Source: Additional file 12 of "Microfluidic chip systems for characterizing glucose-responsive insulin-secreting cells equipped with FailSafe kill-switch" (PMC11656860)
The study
The authors made a cell line (FSβiPLCs) from mouse pancreatic β cells by interrupted reprogramming and linked a suicide gene, HSV-thymidine kinase, plus mCherry to the cell-cycle gene Cdk1. The prodrug ganciclovir (GCV) is meant to kill dividing cells carrying this switch. They test it in a microfluidic chip.

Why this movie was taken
It is the no-GCV condition of a series at 0, 1, 20 and 50 µM. Cells sit in alginate gel in a central chamber (550 µm wide), separated by PDMS micropillar arrays from two side channels carrying medium with DAPI. Confocal time-lapse: mCherry (red) marks live cells; DAPI (blue) in the medium stains dead (necrotic) cells. Top row: mCherry, DAPI, combined. Bottom row: plots that build up over time of red area, blue area (µm²) and apparent cell viability (%). Printed clock 0 to 130.67 h; no scale bar.

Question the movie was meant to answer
How do the live and dead cell signals behave over several days in the chip without the drug?

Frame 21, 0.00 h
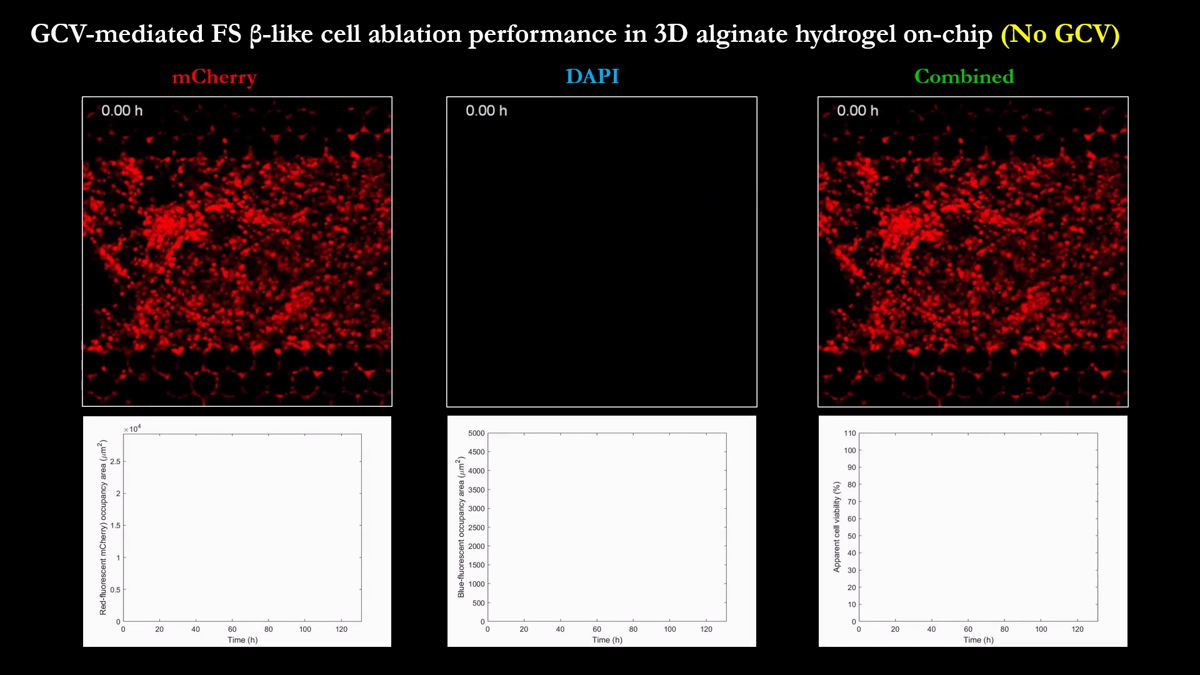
The FSβiPLCs start this drug-free run as a dense mCherry-positive population, with no dead-cell signal visible. These β-cell-derived cells are held in alginate, a porous gel that mammalian cells generally neither digest nor grip well unless adhesion ligands are added (PMC9774270). Oxygen, glucose and DAPI must therefore diffuse in from the side channels, past the pillars.

Because mCherry and HSV-thymidine kinase are tied to Cdk1, the reporter marks cells that are cycling or did so recently, since mCherry is long-lived. A quiescent living cell could be dim. The kinase phosphorylates GCV, which cellular kinases convert to a triphosphate that disrupts DNA replication. Without GCV it is usually tolerated, but not always: strong expression alone killed human iPS cells by unbalancing their nucleotide pools, while spared neural progenitors showed that cell type matters (PMC6413063). The run therefore tests how the switch itself, growth, crowding, nutrient supply and background death shift the signals. DAPI reports death only once the membrane leaks.

Cells fill most of the chamber as rounded single cells and small groups, with one large dense cluster and some cell-poor pockets, probably from uneven loading. Signal also outlines the pillars, so some cells apparently lodge in the gaps. The dark DAPI panel fits intact membranes, but the dye may not yet have penetrated the gel, so it does not prove every cell is viable. The plots are still empty.

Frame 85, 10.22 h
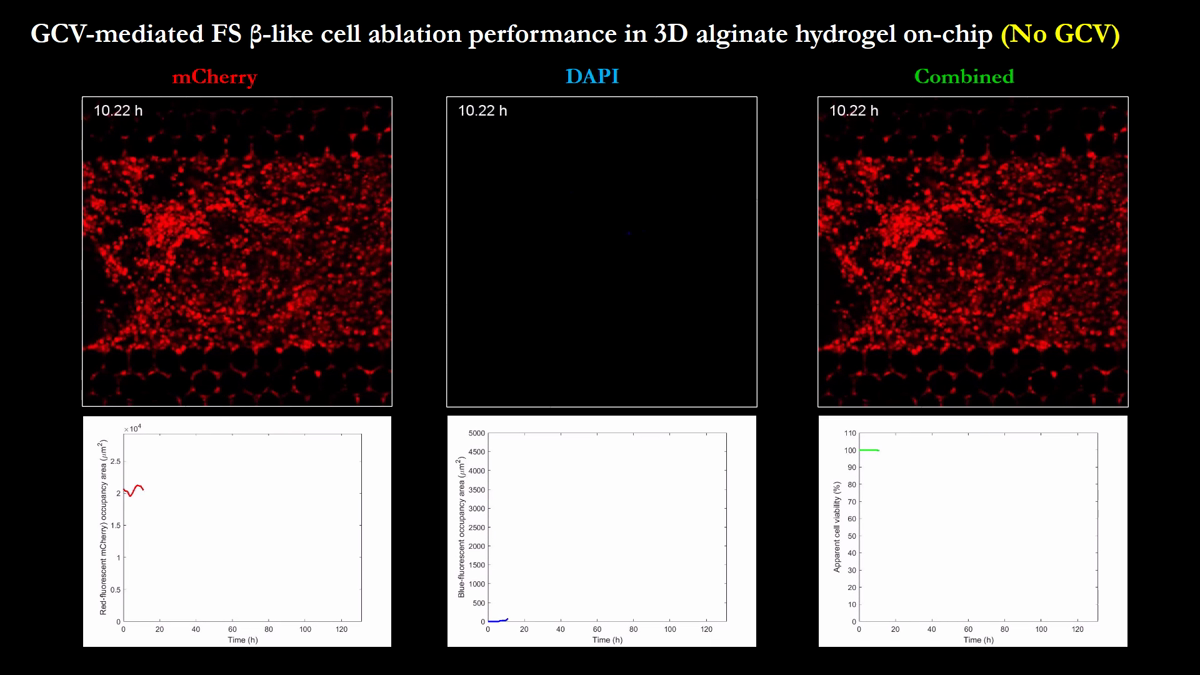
The FSβiPLCs hold steady through the first ten hours, with almost no membrane-rupturing death and no clear net growth. Their mCherry area dips, recovers and returns to about 2 × 10⁴ µm², a wobble too small and reversible to read as a round of division or loss. They may still be recovering from encapsulation, or dividing too slowly to show yet. Area is also a poor count, because daughter cells pressed together or overlapping add little.

The large cluster, smaller groups and cell-poor pockets keep their places to within a few micrometres, less than a cell diameter, as expected if the gel traps cells.

A faint DAPI speck appears near the chamber midline at about 7 h and stays there, and DAPI area rises just above zero, under 1% of the mCherry area, so viability stays near 100%. A speck that holds its place for hours is probably a nucleus, so the dye has reached the interior, which makes the dark panel better evidence of intact membranes.

Signal around the pillars thins by roughly a fifth, and some rings break into arcs and spots in the gaps, so part of it may be debris or loosely held cells rather than a stable cell layer.

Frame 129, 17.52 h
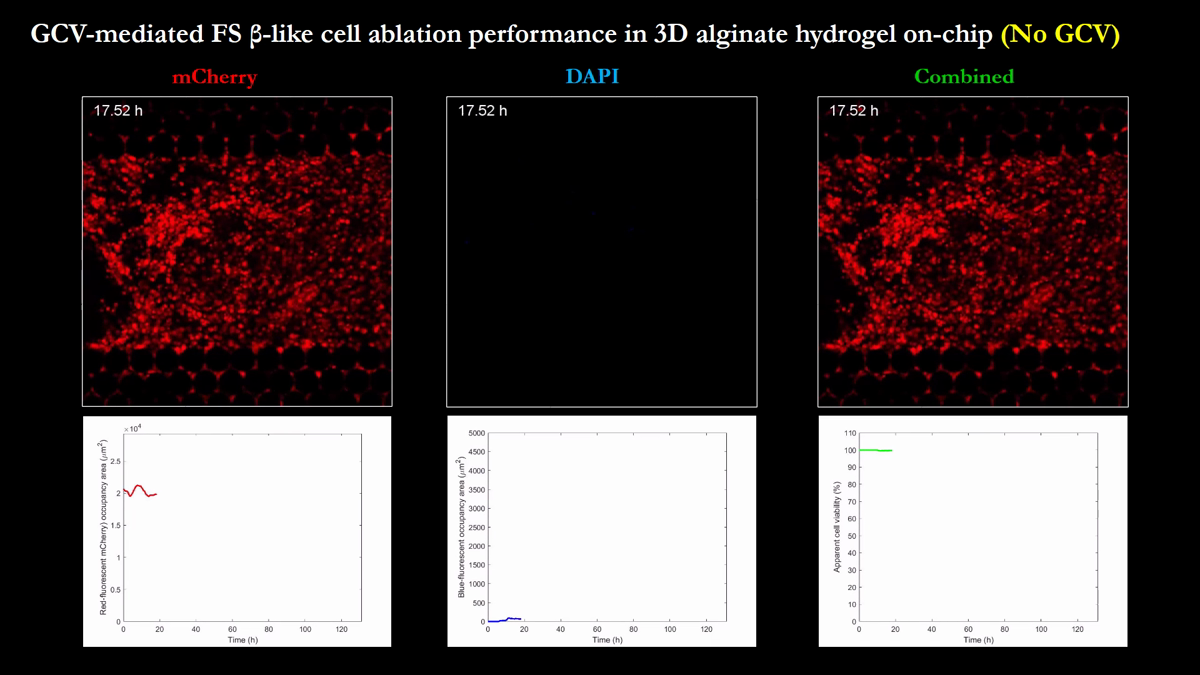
The FSβiPLCs stay alive, but the gel holding most of them shifts. At about 14 h, cells across the sparser part of the chamber begin moving together toward one pillar array, by roughly 8-18 µm by 17.5 h, while the large cluster and the pillars stay put. Neighbouring cells move in register and a dead nucleus is carried along, so this is gel sliding or stretching rather than cells crawling. A pressure difference between the two channels or gel swelling could cause it; nothing here measures either.

Their mCherry area slips from about 2.1 to just under 2 × 10⁴ µm² by roughly 14 h, then levels off, still within the earlier wobble. Membrane rupture does not explain the dip: it removes over 1,000 µm² of mCherry, while DAPI area stays near 100 µm². Lower reporter level or a change of focus is more likely. The plotted area is only a few percent of the chamber, whereas cells visibly cover much more of it, so it is best read as a relative index.

DAPI area stops rising at about 12 h. Three or so faint nuclei are visible and viability holds near 99-100%, so the kinase-bearing cells tolerate gel and dye so far.

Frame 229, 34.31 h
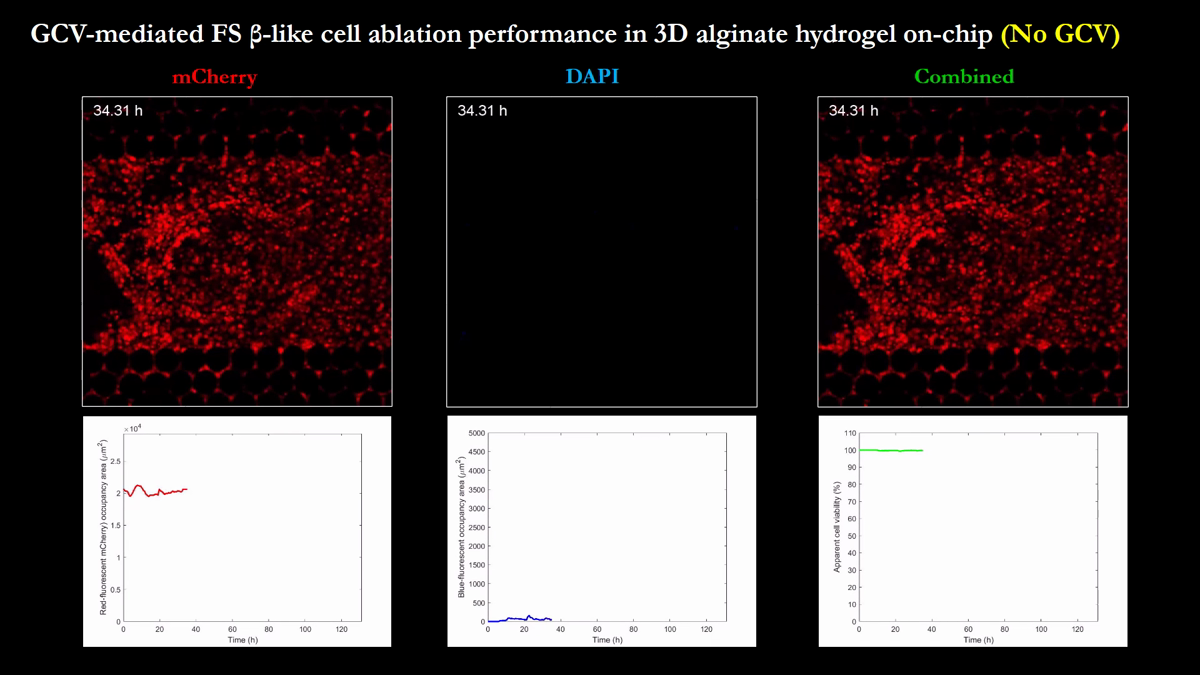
The FSβiPLCs keep their live signal roughly balanced through a day and a half, while the large cluster loosens. Its bright core has been shrinking, and the curved band of cells along its edge, already distinguishable at 17.5 h, stands out more clearly across a darker gap. Cells also sharpen the border of the neighbouring cell-poor pocket and brighten between it and the pillars. The gel completes its shift by about 20 h, adding up to about 5 µm in the sparser part, then settles. Since the cluster barely moves with it, loosening probably reflects cells spreading apart, dimming or leaving focus.

The mCherry area recovers slowly to nearly 2.1 × 10⁴ µm², within the earlier wobble, so sustained rapid proliferation is unlikely unless the area measure hides it. In the sparser region the reporter dims slightly. If every cell had stopped cycling, Cdk1-linked mCherry should eventually fade, but its stability makes this too early a test.

DAPI area peaks near 150 µm² at 22 h, then falls below 100. Two dead nuclei stay recognisable for about 15-20 h before fading near 30 h. Ruptured cells do not recover, so those nuclei probably degraded, left focus or dropped below threshold. Viability stays near 100%.

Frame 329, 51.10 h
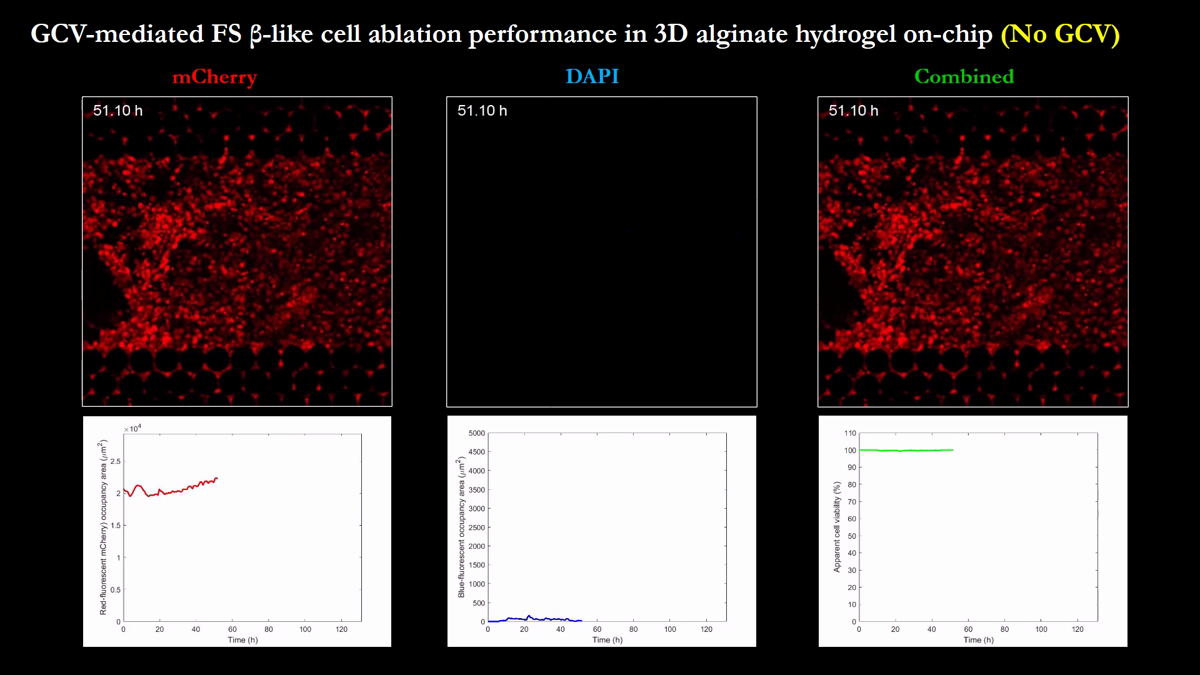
The FSβiPLCs shift from a holding pattern to slow net gain of reporter area, the first trend of the run to pass the early peak. Their mCherry area climbs in small steps from about 2.08 to 2.23 × 10⁴ µm². If area tracked cell number, a gain of about 7-8% in 17 h would mean doubling in nearly a week. The gain is local, though. Signal in the pillar gaps grows by about a quarter, and the dense cells bordering the cell-poor pocket brighten and, from about 46 h, start to advance into it. The sparser region does not brighten. Slow division with cells expanding into free space fits this pattern; swelling, migration or out-of-focus light could add area too, and no division is resolved.

Death does not offset the gain. One dead nucleus lasts most of the interval and others for hours, but DAPI area stays below 100 µm² and viability near 100%. Crowding and diffusion limits are therefore not yet causing detectable membrane rupture.

The sparser part of the chamber slides back by up to about 9 µm, partly reversing the earlier gel shift, as an elastic or pressure-driven gel could. The curved band beside the large cluster remains, with a softer gap.

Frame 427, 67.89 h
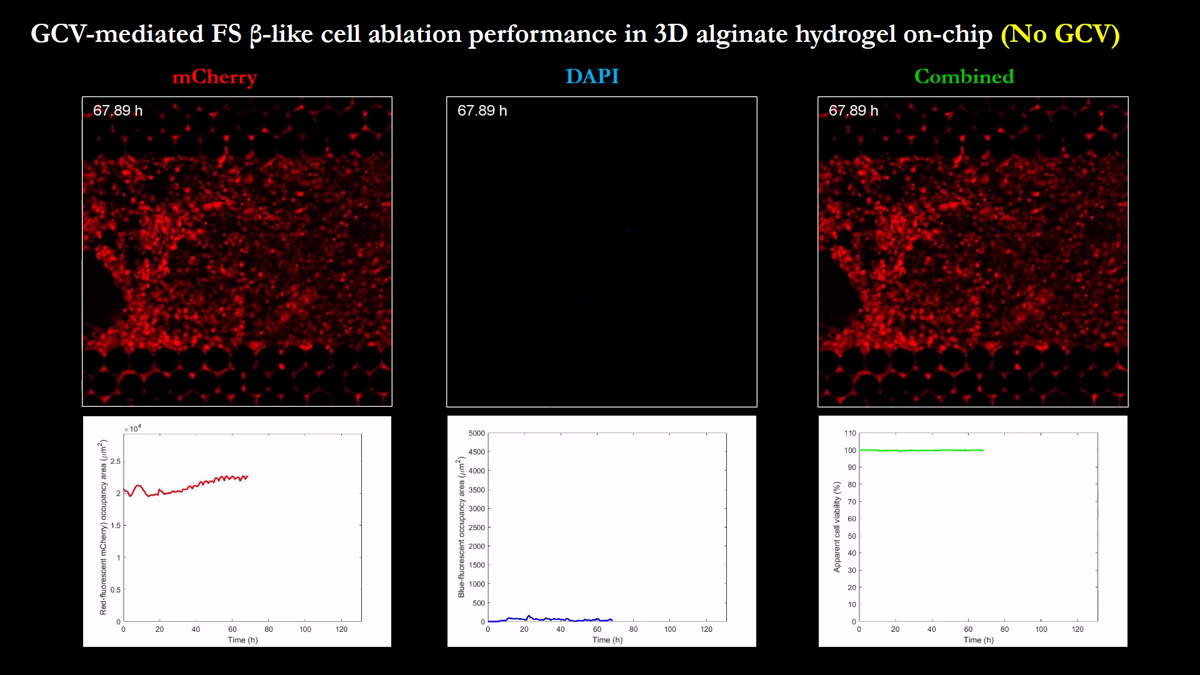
The FSβiPLCs' slow gain in reporter area stalls, but the cells bordering the large cell-poor pocket keep moving in. The mCherry area climbs to about 2.25 × 10⁴ µm² by roughly 55 h, then only wavers by a few percent, so the week-long doubling estimated earlier cannot be extended. Meanwhile the pocket loses about a seventh of its area and its innermost edge advances by about 14 µm. Dense cells may be dividing and pushing outward, spreading, or creeping with softened gel.

Packed cells elsewhere may be slowing their cycle as space, oxygen or nutrients become limiting; alternatively, division continues but new cells overlap old ones. Stable mCherry persists in cells that stop cycling, while division dilutes it unless Cdk1-driven synthesis keeps pace. In the sparser region the reporter dims by about 5%, so the flat total hides gain in one place and loss in another.

The large cluster thins further, and an elongated cell group farther along the chamber gradually loses its outline. A straight seam suggests image tiling, so dimmer cells beyond it need not be less active.

Two dead nuclei hold their places for 15 h or so, yet DAPI area stays below about 100 µm² and viability near 100%, so any growth limit is not yet lethal.

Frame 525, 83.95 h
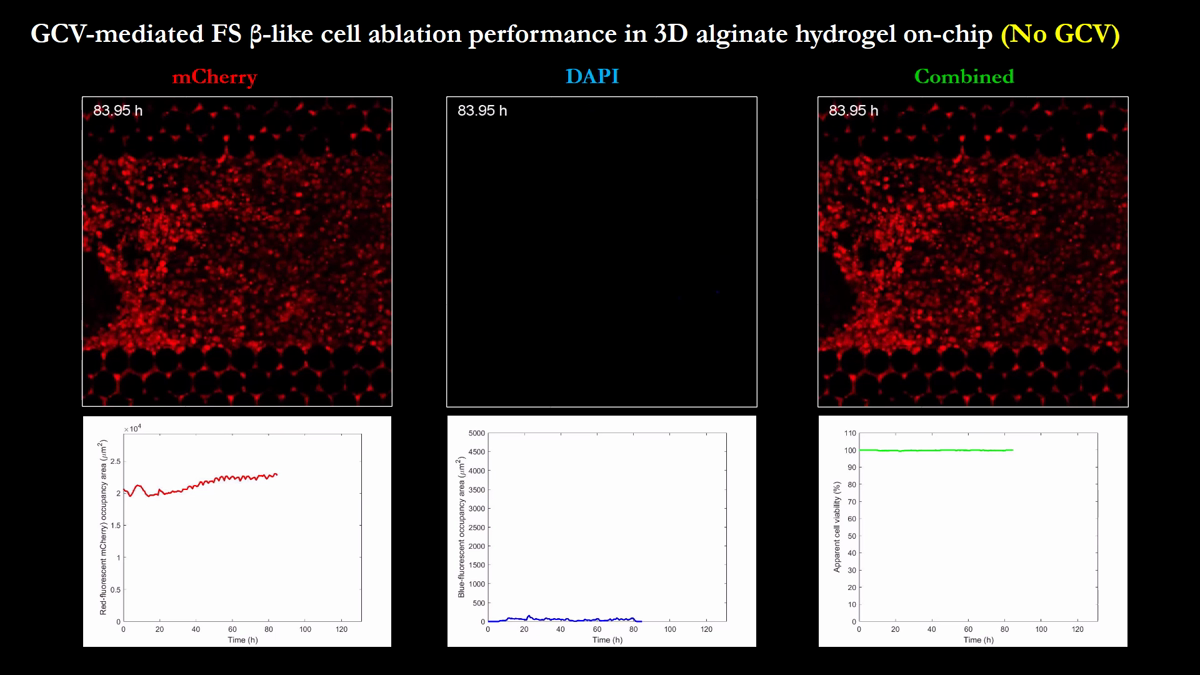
The FSβiPLCs hold their high plateau for about ten more hours, then perhaps resume a very slow gain. Their mCherry area wavers near 2.25 × 10⁴ µm² until roughly 78 h, then edges to about 2.3 × 10⁴. That 2% step is barely larger than the wobble, so the plateau may be a pause rather than a ceiling.

The reporter now diverges between neighbourhoods. Dense cells bordering the pocket stay bright and advance by another 11 µm or so, whereas the sparser region has dimmed by about a quarter since 10 h. Uniform bleaching cannot explain both. Cells in the dense border may still drive Cdk1-linked synthesis while others slow their cycle, or packing and focus may alter the signal.

Supply seems adequate for survival. In dense tissues, cells more than 100-200 µm from a source often become hypoxic, and midline cells here are about 275 µm from either channel. Their reporter has faded, but cells close to one channel have faded almost as much, and no band of DAPI-positive nuclei forms along the midline. Oxygen may also enter through gas-permeable PDMS.

One dead nucleus visible since about 48 h fades near 80 h; DAPI area then falls close to zero, and viability stays near 100%.

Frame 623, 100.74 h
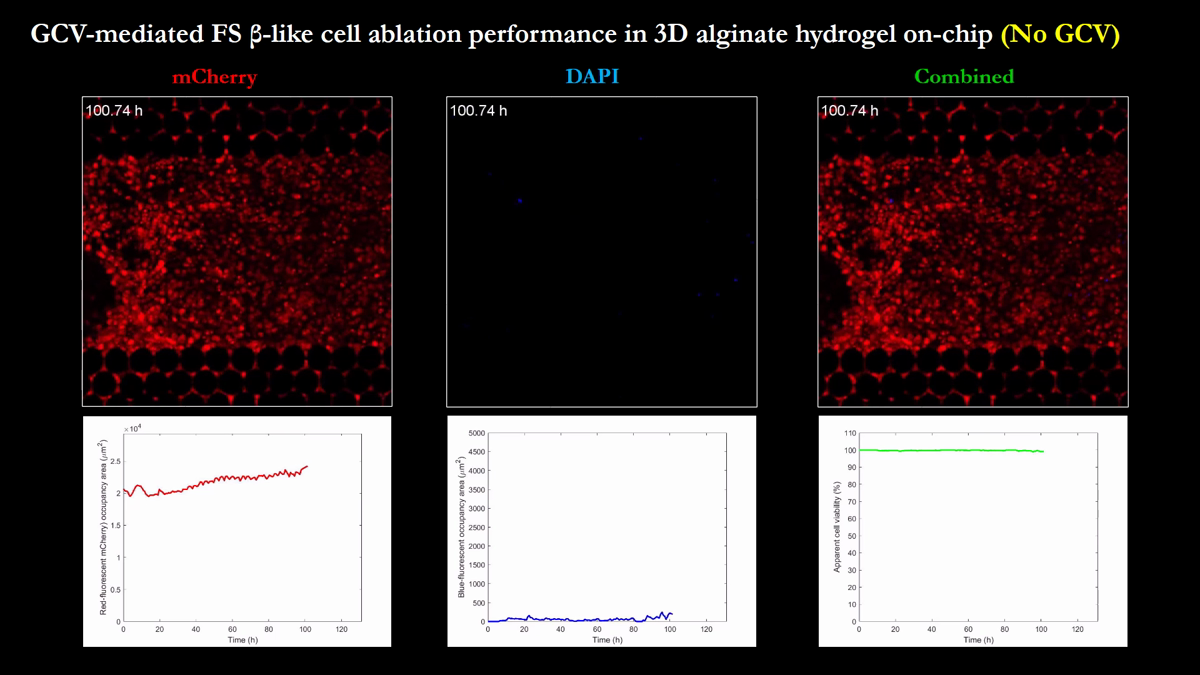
The FSβiPLCs resume slow net gain in reporter area while a trickle of membrane-rupturing death begins. Their mCherry area zigzags around 2.3-2.35 × 10⁴ µm² until about 97 h, then rises to about 2.4 × 10⁴. Cells bordering the large cell-poor pocket fill about a fifth more of it, and signal strengthens in the pillar gaps, both consistent with slow expansion into free space. Part of the rise needs caution: from about 91 h the whole field looks softer-edged and the sparser cells slide by 5-7 µm, as in a small gel or focal shift, and blur adds faint area.

DAPI area leaves zero after about 86 h and peaks near 250 µm² at about 95 h, the highest so far. Visible nuclei rise from one or two to about a dozen. One has stayed in place since about 87 h and another since about 93 h, as expected of dead nuclei trapped in gel, and both are brighter than most earlier ones. They are scattered across the chamber width rather than banded along the midline, which favours sporadic turnover over an oxygen-starved core. Death remains about 1% of signal area, so viability dips only to about 99%.

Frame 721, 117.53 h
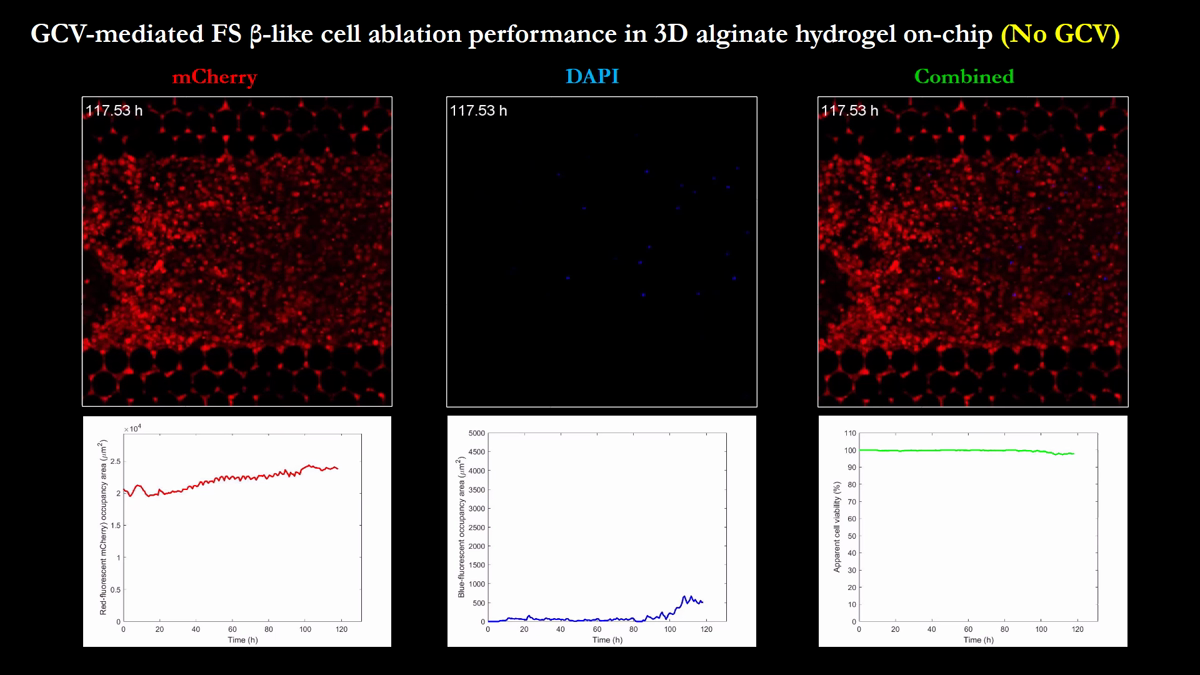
The FSβiPLCs pass from slow gain into a plateau as membrane-rupturing death rises from a trickle to a small wave. DAPI area climbs from about 200 to 650 µm² between 100 and 108 h, wavers, then eases to about 500. The mCherry area peaks near 2.43 × 10⁴ µm² at about 102 h, then settles near 2.4 × 10⁴. Viability falls only to about 98%.

There is no GCV to activate. The kinase alone can be toxic in some cells (PMC6413063), but four quiet days make it an unlikely sole cause. By 117.5 h none of about 18 dead nuclei lies in the dense third of the chamber around the cluster and pocket, although that third holds about a third of the mCherry-positive cells. Nor do they form a midline band, so crowding or hypoxia alone fits poorly. Cumulative stress from imaging, DAPI exposure or long culture is plausible, but untested here.

The brightest DAPI nucleus vanishes at about 112 h after some 19 h, so being trapped in gel does not keep a dead nucleus detectable; DAPI area therefore probably undercounts cumulative death. Cells beside the pocket keep filling it, by about another sixth, so expansion or spreading there continues while death begins elsewhere.

